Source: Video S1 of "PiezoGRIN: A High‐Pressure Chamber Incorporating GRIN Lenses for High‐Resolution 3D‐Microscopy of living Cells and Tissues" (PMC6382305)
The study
The authors build a pressure chamber with gradient-index rod lenses as optical windows and test whether unstained muscle can be imaged in it by multiphoton microscopy at raised hydrostatic pressure.

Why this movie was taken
As a proof of concept on living tissue. A piece of live interosseous muscle from a C57BL/6N mouse paw, in calcium-free high-potassium solution (which electrically silences the fibre membrane), is compressed to 30 MPa. There is no stain: the signal is second harmonic generation, excited at 810 nm and collected in transmission, which reports the A-bands of the sarcomeres. It is shown in false colour from black through blue to white. Single panel; clock in mm:ss, 00:00 to 04:39, 400 frames (about 0.7 s apart if evenly spaced). Scale bar 30 µm. The figure legend puts the end of compression at 1 min; the methods say recording began after 30 MPa was reached, so the exact pressure in the first minute is unsure.

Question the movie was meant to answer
What, if anything, happens to the shape, striation pattern and signal of individual living muscle fibres at 30 MPa, and when?

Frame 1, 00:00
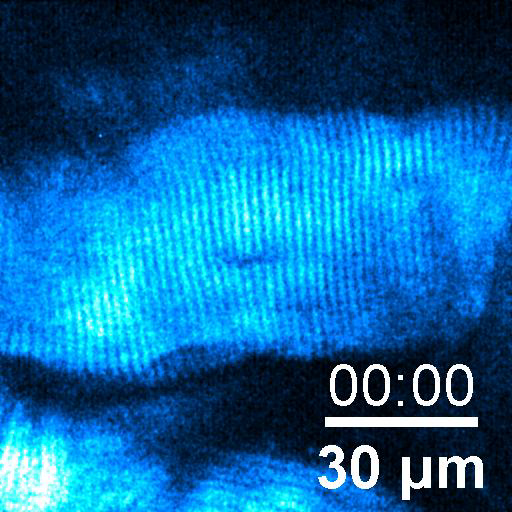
These are living skeletal muscle fibres from a mouse paw, each packed with myofibrils built from repeating sarcomeres. In the A-band of each sarcomere, myosin molecules lie in ordered thick filaments. That order generates the second harmonic signal without a stain, so the signal reports myosin packing and alignment more than the amount of protein. Normally depolarisation makes the sarcoplasmic reticulum release calcium, which lets myosin heads bind actin and shorten the sarcomere. Here high potassium holds the membrane depolarised and unable to fire, and there is no external calcium, so shortening would have to come from internal calcium or from pressure acting on the proteins or membranes. The experiment asks whether 30 MPa disturbs this lattice or makes fibres contract.

At the start the central fibre, roughly 45 µm across, is well ordered. Its A-bands run across most of its width at about 2 µm spacing, near the usual resting length of mouse sarcomeres, with no contraction clot or torn region. A dark gap separates it from brighter neighbouring fibres. A short slit along its axis lacks myosin, perhaps a nucleus or a cleft between myofibrils. Patchy striation probably reflects fibre tilt or depth, not damage. Pressure may already be high, so this is not a certain unpressurised baseline.

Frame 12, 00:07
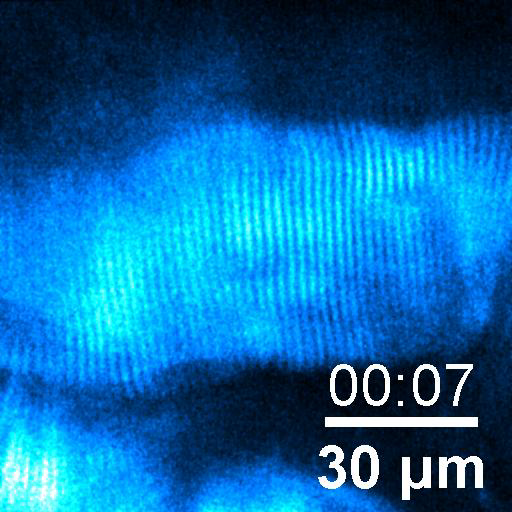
The fibre keeps its sarcomere lattice for about six seconds, then the tissue moves as a body. For most of this interval the A-bands, the fibre outline and the axial slit hold still, so the myofibrils are neither shortening nor losing myosin order. Around 00:06 to 00:07 the central fibre shifts about 2 µm sideways toward the neighbours below it, narrowing part of the gap between them. Its A-bands stay near 2 µm apart and run straight, whereas active contraction should draw them closer together along the fibre.

The slit nearly vanishes and the striations soften at one end while staying crisp at the other. This uneven change suggests that the fibre also tilted or moved in depth, so a different optical section is now in view. The local dimming is therefore weak evidence for myosin disorder. The likely cause is passive settling of the tissue or chamber optics under pressure, though a pull from a contracting fibre out of view cannot be excluded.

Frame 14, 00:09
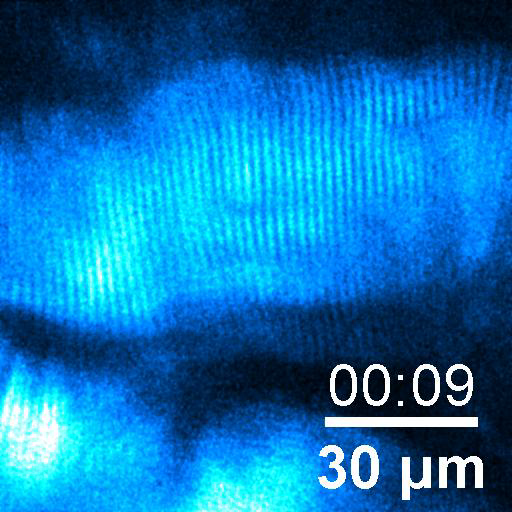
The tissue lurches as one piece, and the central fibre keeps its sarcomere lattice. Within about two seconds the fibre moves roughly 10–11 µm sideways, away from the neighbours it had approached at 00:07, and those neighbours travel about the same distance. Such a shared movement probably comes from the sample slipping or the chamber optics shifting as pressure settles. A pull transmitted from a contracting region outside the field remains possible.

The fibre stays about 45 µm wide and its A-bands remain near 2 µm apart, so its sarcomeres are not visibly shortening. A-bands sharpen at one end and soften toward the other, which suggests a slight tilt or depth change more than lost myosin order. The faint striations in the gap are a residual image of the fibre's previous position, left by blending of successive scans, not a fragment shed from it. Such blending may also explain part of the softening noted at 00:07.

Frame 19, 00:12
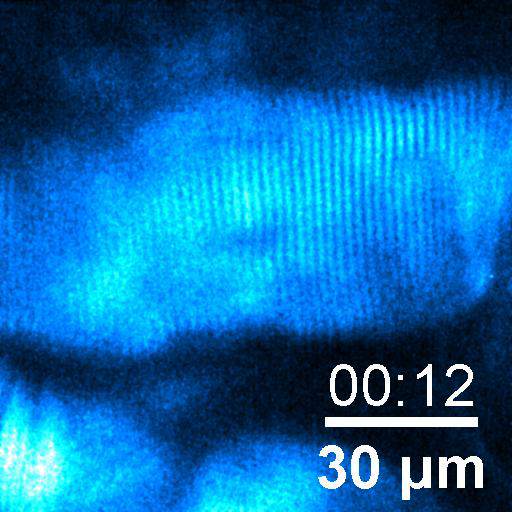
The tissue slides part of the way back after the lurch, and the central fibre keeps its sarcomere lattice. Over about three seconds the fibre and its neighbours move back together by roughly 5 µm, almost half the earlier jump. After a slow first second the pace settles near 1.7 µm per second and does not slacken. Recoil of stretched tissue should slow as it goes, so a shared, steady return suits something moving the whole preparation, perhaps changing pressure or the mounting, at least as well. Contraction of this fibre is a poor explanation, though the movie cannot identify the source.

Once the lurch ends, the A-bands become crisp across nearly the whole fibre and the myosin-poor slit reappears, so the earlier softening was not lasting loss of myosin order. The striations in the gap vanish by the next scan, supporting their reading as residual image. By 00:12 one end of the fibre has lost its clear banding while the other stays sharp at about 2 µm spacing. The neighbour beside the softened end blurs too, so a local tilt or depth change is likelier than myosin disorder, though focal disorder is not excluded.

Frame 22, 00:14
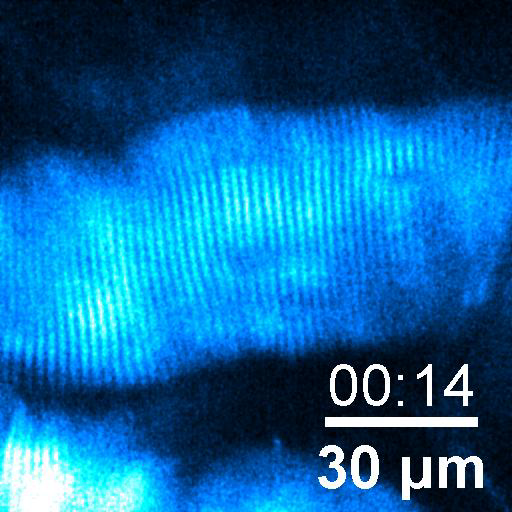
The fibre's sarcomere lattice turns out to be intact at the end that had lost its banding. Over about two seconds the A-bands there go from faint to crisp, at the same 2 µm spacing, and the neighbour beside them regains its striations at the same time. Thick filaments are unlikely to fall out of register and realign this fast in two fibres together, so this strengthens the tilt or depth reading at 00:12 and makes focal myosin disorder unlikely. The far end of the fibre now softens instead, as expected if the tissue is rocking through a thin optical section.

The fibre and its neighbours also keep sliding back, by roughly 3–5 µm, so most of the lurch has now been undone. The recovered end moves further, and its A-bands lean slightly, staying across the fibre axis, which suggests a small turn or bend. With spacing and width unchanged, passive settling still fits better than shortening of this fibre.

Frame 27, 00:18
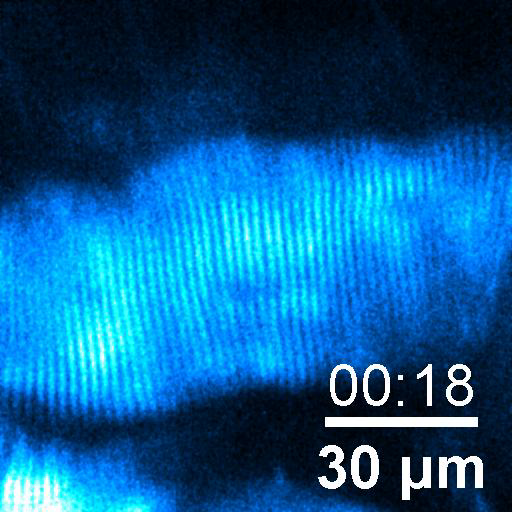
The tissue keeps sliding as a body, and the central fibre's sarcomeres neither shorten nor lose register. Over about four seconds the fibre moves another 6–7 µm sideways at a fairly steady pace. The neighbours travel with it, so the gap is nearly unchanged. A-bands stay about 2 µm apart, and the brightest myosin patches keep their spacing along the fibre, which argues against active contraction here.

At the far end, A-bands partly sharpen along the flank facing the gap, so the softening at 00:14 was again probably a matter of depth. The myosin-poor slit persists.

The return since 00:09 now totals about 14–15 µm and exceeds the lurch of 10–11 µm. Elastic recoil would be expected to slow as the tissue neared its old position, not to carry it steadily past, so this slide weakens that explanation in favour of the preparation being moved, probably by pressure still changing or the mounting still settling. The movie cannot distinguish these.

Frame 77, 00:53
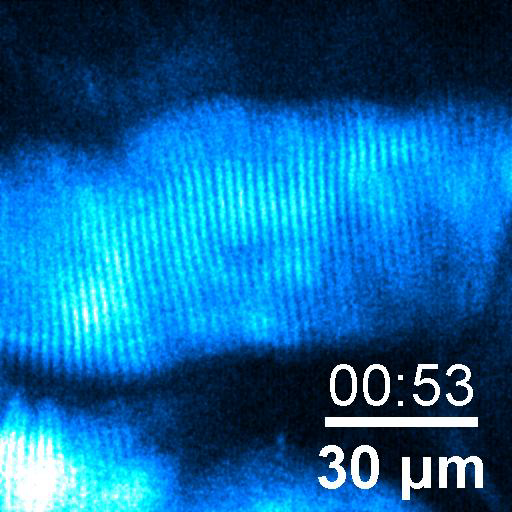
The fibre's sarcomeres keep their register while the whole tissue is pushed to and fro several times, so nearly a minute in there is still no sign of contraction. The slide seen at 00:18 runs on for about 4 µm until 00:21, then reverses by 6 µm within two to three seconds. The fibre swings about 4–5 µm toward its neighbours' side and back again by 00:30. It then makes its largest excursion, about 9 µm by 00:36, and returns 12 µm by 00:42. A smaller swing follows around 00:49, and by 00:53 the fibre lies about 7 µm beyond its 00:18 position.

The neighbours move with it, and the gap between them barely changes. A-bands soften during the faster phases, as at 00:37, and are crisp again afterwards at about 2 µm spacing, so the blur was probably motion or depth, not myosin disorder. The fibre hardly moves along its own axis, and the brightest myosin patches keep their separation, arguing against local shortening.

Four advances and returns in about 35 seconds look more like something acting on the specimen repeatedly than one drift. Strokes of pressurisation still under way are a reasonable guess; a slipping mount or refocusing could look similar.

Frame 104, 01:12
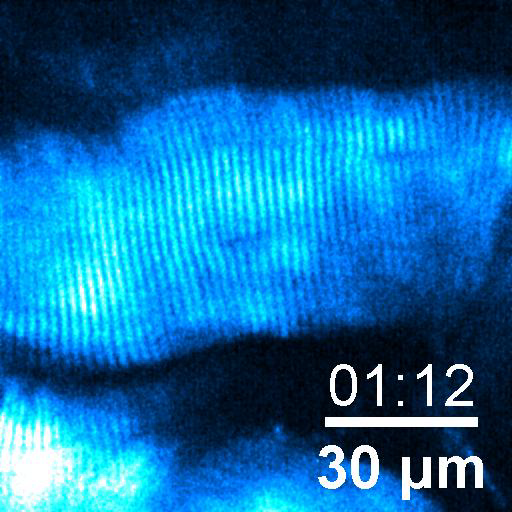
The central fibre keeps its sarcomeres in register past the one-minute mark, where the legend places the end of compression, and nothing abrupt happens as the clock crosses it. By 00:56 the tissue has shifted about 2 µm toward the neighbours' side. It then eases back over the next 16 seconds, ending roughly 3 µm beyond its 00:53 position. The neighbours make nearly the same excursion, so this is again movement of the preparation, much smaller than the earlier swings. That fits settling as pressure steadies, though focus correction could look similar.

The A-bands become crisper across the fibre and reach closer to its gap-side edge, while the myosin-poor slit regains a sharp outline. A slightly different optical section or less motion explains this better than new myosin ordering. Spacing stays near 2 µm and the brightest myosin patches remain almost equally far apart, so there is still no resolvable shortening. If 30 MPa is now established, the lattice has tolerated its first seconds there.

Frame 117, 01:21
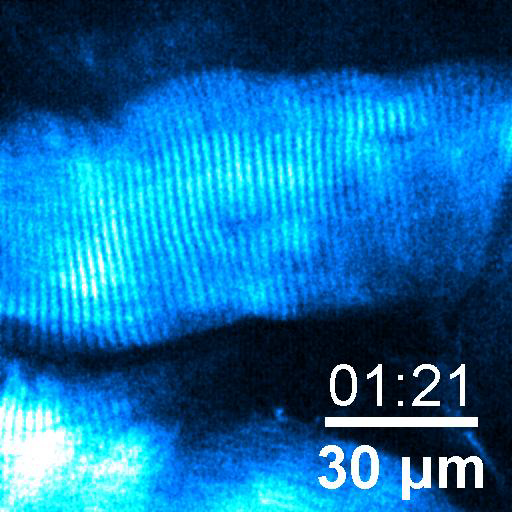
The sarcomere lattice of the central fibre stays intact through another small shift of the whole tissue, now after the stated end of compression. The fibre and its neighbours move together about 3 µm in the direction of the earlier easing, so the gap between them barely changes. Most of this happens in the first two seconds. The tissue then nearly holds still, with slight further creep at most.

The A-bands soften briefly during the fast phase and are crisp again afterwards at about 2 µm spacing. That brief softening fits motion between blended scans better than loss of myosin order. The brightest myosin patches also keep their separation along the fibre, so no shortening is resolvable. Faint banding becomes clearer in one neighbour, probably because the optical section has changed slightly.

Movement after 01:00 weakens my suggestion that the preparation was steadying as pressure stabilised. Delayed slipping or refocusing could explain it, but the movie cannot separate them.

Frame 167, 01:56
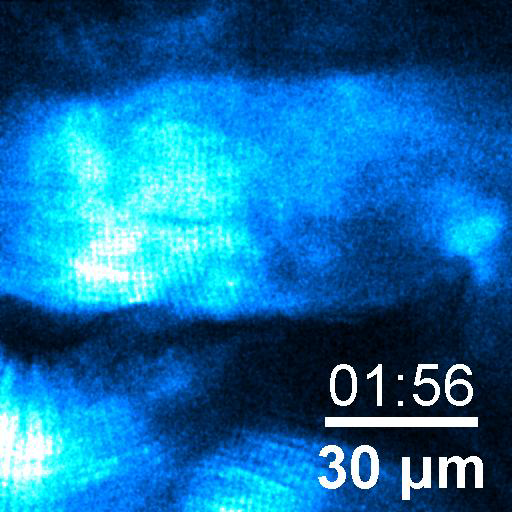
The central fibre contracts: between 01:46 and 01:56, some 45–55 s after the stated end of compression, its sarcomeres shorten by about a fifth. Until 01:46 most A-bands stay near 2 µm apart, although a shift in depth around 01:33 brings a tapering end or edge into view. From about 01:38 the spacing at the opposite end creeps from about 1.9 toward 1.8 µm, perhaps the first shortening there. Bands then vanish within about three seconds, with faint ones left longest on one far flank. Sliding of the lattice along its axis, smeared across blended scans, probably hides them.

Finer bands return first at the end away from the taper, at about 1.7 µm by 01:52 and 1.55–1.6 µm by 01:55. Similar bands reach the middle by 01:56, so shortening spreads along the fibre at several micrometres per second. The first region to shorten brightens by about a quarter, the far half dims, and the tapering region becomes a bright clump drawn about 3 µm inward. A neighbour stays striated, so whole-tissue defocus is unlikely. Tilt would widen the apparent spacing, not narrow it.

A contracting end merely pulling on relaxed sarcomeres would stretch them, so the spread is probably active, as in a contracture fed by calcium leaking from the sarcoplasmic reticulum. Direct activation of actomyosin is the alternative: mouse heart cells shorten slowly at 5–20 MPa, an effect shown at 20 MPa without an acute calcium transient (PMC9463647). Calcium is not measured here.

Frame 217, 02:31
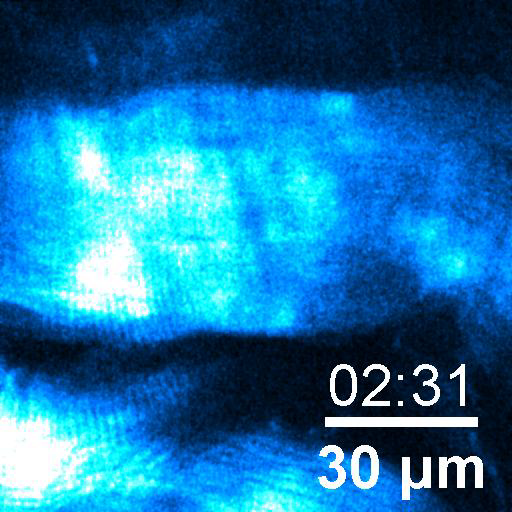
The contraction reaches the rest of the central fibre, which then holds its shortened state without relaxing. Along the flank that kept its old bands longest, fine bands appear at about 1.66 µm around 01:58 and tighten to 1.57 µm by 02:01, matching the first half at about 1.55 µm. Sarcomeres are now roughly 22% shorter than at the start. Over the same seconds the bright clump is drawn about 6 µm along the fibre toward the bright half, whose brightest patch hardly moves, as expected if the stretch between them is shortening.

By about 02:13 the clump has split into lobes, and the outer one eases back by about 3 µm by 02:31, probably as stretched or tilted material settles. A dark oblique furrow also becomes distinct across the fibre beside the bright half, perhaps a fold of the shortened lattice. Fine bands become harder to see after about 02:06, but where they remain the spacing is still about 1.55 µm, so a change of section is likelier than relaxation or lost order.

The dimmed half partly regains signal, which makes permanent myosin loss there unlikely. A neighbour that still shows bands also brightens, so depth or signal collection may contribute besides myosin packing. The lack of relaxation suggests sustained contracture, probably from internal calcium outpacing reuptake or cross-bridges failing to detach; the movie cannot distinguish these.

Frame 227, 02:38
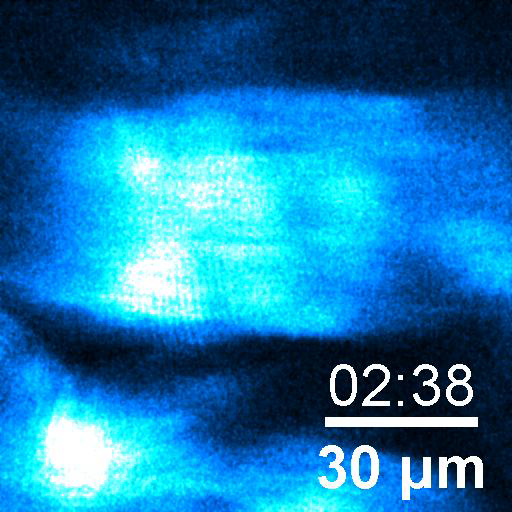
The shortened-looking fibre is now carried along its own axis, with no resolvable further contraction. It slides about 1–3 µm toward its clumped end between 02:31 and 02:36, then roughly 7 µm more in the last two seconds. Its bright patches move about 9–10 µm in total, the terminal clump by a similar amount as far as its blurred outline allows, and the neighbour's brightest region goes with them. Such shared motion suggests a slipping mount or a pull from muscle contracting out of view; the movie cannot separate these.

The bright half travels with the fibre, so its strong signal belongs largely to this stretch of tissue, not to uneven illumination. Its peak signal falls slightly while fine banding persists in the bright patch, so some thick filaments remain in register.

The neighbour loses its clear striations as the clump's lobes blur. Motion or a depth change is likelier than contracture there, which only a later steady view could exclude.

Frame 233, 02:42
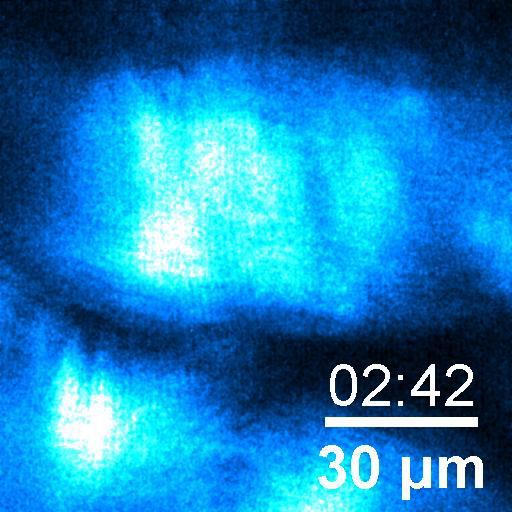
The shortened fibre pauses without relaxing, and then the whole tissue is displaced again. By 02:39 it has slid about 2 µm further along its axis, and it then nearly rests until 02:41. In that steadier view, fine A-bands sharpen in and beside the bright patch at about 1.5 µm, against the original 2 µm, so its thick filaments keep register in a lattice still shortened by roughly a quarter. The oblique dark furrow present since about 02:15 has travelled with the fibre and stands out again, and part of the fibre's edge looks scalloped. Strongly shortened fibres are known to wrinkle like this, and a fold that keeps its place on the fibre fits that, though a different section may contribute.

The neighbour also develops blunt, pointed ridges and recovers no clear regular banding in its brightest region, which weakens my preference at 02:38 for motion over contracture there.

After 02:41 both fibres shift sideways about 5–7 µm and blur. The bright patches keep their separation, so this is passive displacement, not resolvable further shortening.

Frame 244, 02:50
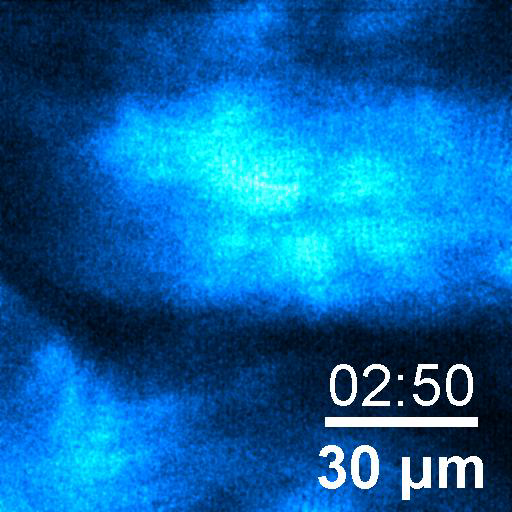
The contracted fibre is now sampled at different depths rather than visibly changing state. Between 02:43 and 02:46 its outline stays nearly in place while its edges sharpen, a myosin-poor slit about 10 µm long opens along one flank, and its signal falls as the neighbour's rises. At 02:47 and 02:48 this largely reverses, and by 02:50 a different section is in view, with both fibres dimmer over most of their length. Myosin packing is unlikely to change back and forth this fast; focus being swept, or tissue moving in depth, fits better.

Fine A-bands cross each section where they can be resolved, at about 1.55 µm against the original 2 µm. The shortened lattice therefore extends through some depth of the fibre and is still in register.

By 02:50 finely banded muscle continues past the clump, so I was probably wrong to treat the clump as the fibre's end: it may be a fold or knot of contracture. Depth could then mimic part of its movement at 02:01, but the narrower band spacing shows shortening without relying on it.

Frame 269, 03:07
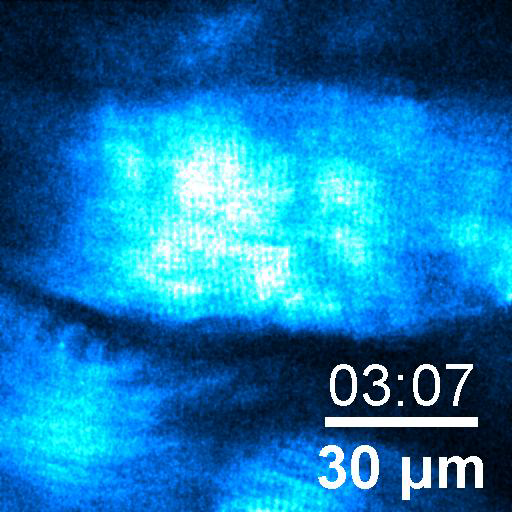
The central fibre holds its contracted state, and its thick filaments are still in register more than a minute after the original pattern vanished. By 02:55 its signal rises and its edges sharpen. The adjacent neighbour brightens too, so a return into focus explains this better than new myosin packing. The fibre and that neighbour then shift together by roughly 5 µm along the fibre axis before nearly resting from 02:59 to 03:07.

In this steady view, fine A-bands cross much of the bright region at about 1.56 µm, the same spacing as at 02:01. Sarcomeres thus stay about 22% below their starting length, neither relaxing nor shortening further. At this length the myosin filaments probably almost reach the Z-discs, which would limit more shortening. That fits sustained contracture, with calcium or attached cross-bridges as unmeasured causes.

The neighbour shows small finger-like ridges along its gap-side flank, probably wrinkled membrane or buckled myofibrils from shortening, though a changed section could have exposed them. Another fibre below has coarse lines along it, but its cross-bands are fine, about 1.65 µm, as they already were before the central fibre contracted. It may have been short from the start, so it is not evidence of a relaxed fibre.

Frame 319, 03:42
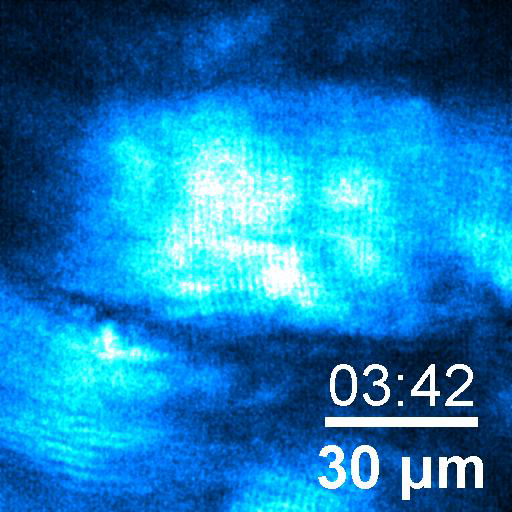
The central fibre holds its contracted state through another excursion and recovery, with no sign of relaxation. Its pattern blurs at 03:13 and returns by 03:19. Between 03:22 and 03:25 a section with a sharp, arched border passes through view, with the same slit along one flank and the same flare of signal below as at 02:46. By 03:30 nearly the earlier bright patches are back, then stay steady to 03:42. Returning to a section seen before fits refocusing or movement in depth, not cycles of contraction. The patches end about 3–4 µm further along the axis with their separation unchanged. Fine A-bands still cross them at about 1.56 µm, so the lattice has stayed in register and shortened for more than 1.5 min, consistent with sustained contracture or rigor-like cross-bridges.

The neighbour now shows a bright, pointed myosin-rich spot at its gap-side flank, where the ridges are less distinct. The spot returns after the depth excursion, so it is not just an effect of one moment's focus; it may be a fold or local contraction knot. Deeper in lie coarse lines about 2.1 µm apart, running roughly along the central fibre's axis. That regular spacing matches resting sarcomeres, so they may be A-bands in muscle turned nearly at right angles, although myofibril bundles could be spaced similarly. A changed section probably revealed both, so they are not clear evidence of fresh contraction.

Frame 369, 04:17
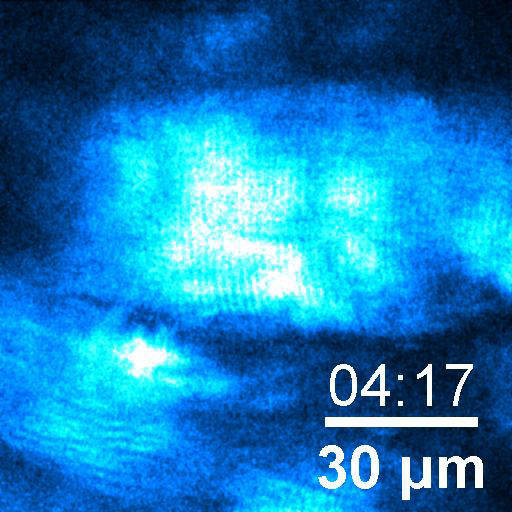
The central fibre holds its contracted state while the neighbour beside it now slowly changes shape on its own. Over 35 seconds the central fibre's bright patches stay in place to within about 1 µm, and its fine A-bands keep a spacing of about 1.56 µm, so its thick filaments remain in register almost 2.5 min after the original pattern vanished, with no sign of relaxation.

The neighbour's myosin-rich spot moves roughly 4–6 µm along its flank and about 2 µm deeper into the fibre, faster after 04:00, while its bright area about doubles. The coarse lines deeper in the neighbour shift only about 2 µm and fainter structures near its tapered side about 1 µm, so the tissue there is deforming, not merely being carried along. Slipping of the whole mount cannot explain this. A slowly tightening contraction knot, still concentrating myosin, fits well, though a small drift in depth through a slanted fold could look similar.

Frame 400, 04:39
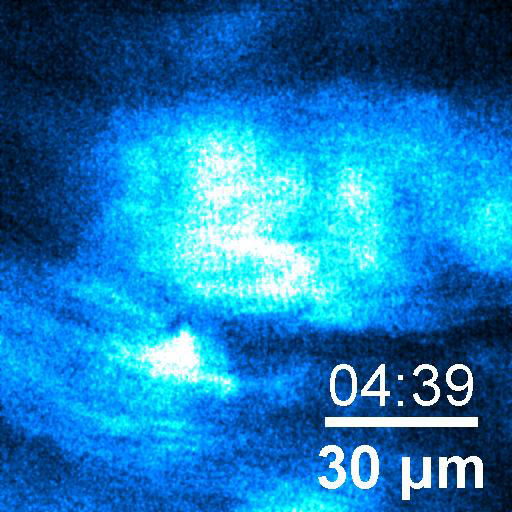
The neighbouring fibre keeps deforming until the recording ends, while the central fibre stays contracted-looking. The neighbour's myosin-rich spot moves another 6 µm or so along its flank at a fairly steady pace, growing broader and brighter until about 04:35. The coarse lines deeper in move the same way by roughly 4–5 µm, and the central fibre's patches by only 1–2 µm. This gradient suggests that part of the neighbour is being pulled or sheared along the central fibre, probably by a tightening contraction knot or by shortening out of view. Oblique strands emerge behind the spot as the dark pocket there narrows, perhaps bent myofibril bundles, though slow depth drift could contribute.

Fine A-bands still cross the central fibre at 04:35, nearly three minutes after the original pattern vanished. Their faintness at 04:39 comes with a noisier scan, so it is not evidence of myosin disorder. No relaxation is seen, consistent with sustained contracture at 30 MPa, although calcium and cross-bridge state remain unmeasured.

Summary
In skeletal muscle, ordered myosin thick filaments generate the second harmonic signal, and calcium released inside the fibre normally lets myosin pull on actin and shorten each sarcomere. From 00:00 to about 01:46 the central fibre kept its A-bands about 2 µm apart over most of its length. During the first minute the whole tissue was pushed to and fro by up to 12 µm several times (00:08 to 00:42), with smaller movements to about 01:15; bands blurred and recovered, so those changes were motion or depth, not myosin disorder. Between 01:46 and 02:01 the fibre contracted. Its bands blurred away within about three seconds, then returned at 1.55–1.6 µm, first at the end away from a tapering region (about 01:52) and later along the rest. Signal rose where shortening came first, and a bright clump was drawn inward. Sarcomeres stayed near 1.56 µm, about 22% shorter and still in register, to 04:37. From 03:42 to 04:39 a myosin-rich spot in the neighbour moved and brightened while the central fibre stayed nearly still. Sustained contracture is the likeliest explanation, but neither calcium nor force was measured.

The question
The movie answers this for one fibre. It tolerated the first 45 s or so after the stated end of compression with little change, apart from a small narrowing of bands at one end from about 01:38. It then shortened by about a fifth within 15 s and did not relax. The frames at 00:00 and 01:43 show the resting state, 01:49 the vanished bands, 01:56 the changed one, and 03:07 and 04:35 persistent fine bands. Tilt cannot explain the finer spacing, because it would widen the bands. Shape changed less: the fibre is about 47 µm wide before and 48–49 µm after, against the 53 µm or so that uniform shortening at constant volume would predict, so it may have thickened in depth or been cut off-centre. Causation by pressure is not shown, because there is no certain unpressurised baseline, decompression or unpressurised control, and laser damage could also cause contracture. In mouse heart cells, pressures of 5–20 MPa do cause slow shortening, and at 20 MPa no acute calcium transient was found (PMC9463647).

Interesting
First, the contraction spread along the fibre: fine bands appeared about 5 s later some 30 µm further along. Relaxed sarcomeres pulled by a contracting end would lengthen, so this looks like an active front, perhaps calcium releasing more calcium. Confidence in the spread is high, in calcium low. Calcium imaging under pressure, with and without ryanodine receptor block, would test it against direct activation of actomyosin.

Second, the shortening stopped near 1.56 µm. Second harmonic images can show one or two bands per sarcomere (PMC4676038), but a doubled pattern would give 1 µm, and the spacing fell continuously through 1.8 and 1.7 µm, so real shortening is favoured with high confidence. Myosin filaments meeting the Z-discs may set the limit; compression of these filaments is the traditional explanation for failing force at short lengths (PMC11936678). A Z-disc label would show this.

Third, the neighbour changed later and differently: its spot travelled about 9–11 µm from 03:42 to 04:39, while coarse lines deeper in moved about 7 µm. This could be a tightening contraction knot or passive shear, with depth drift possible. Confidence is low to moderate. Repeated z-stacks, with myosin blocked, would distinguish active from passive deformation.

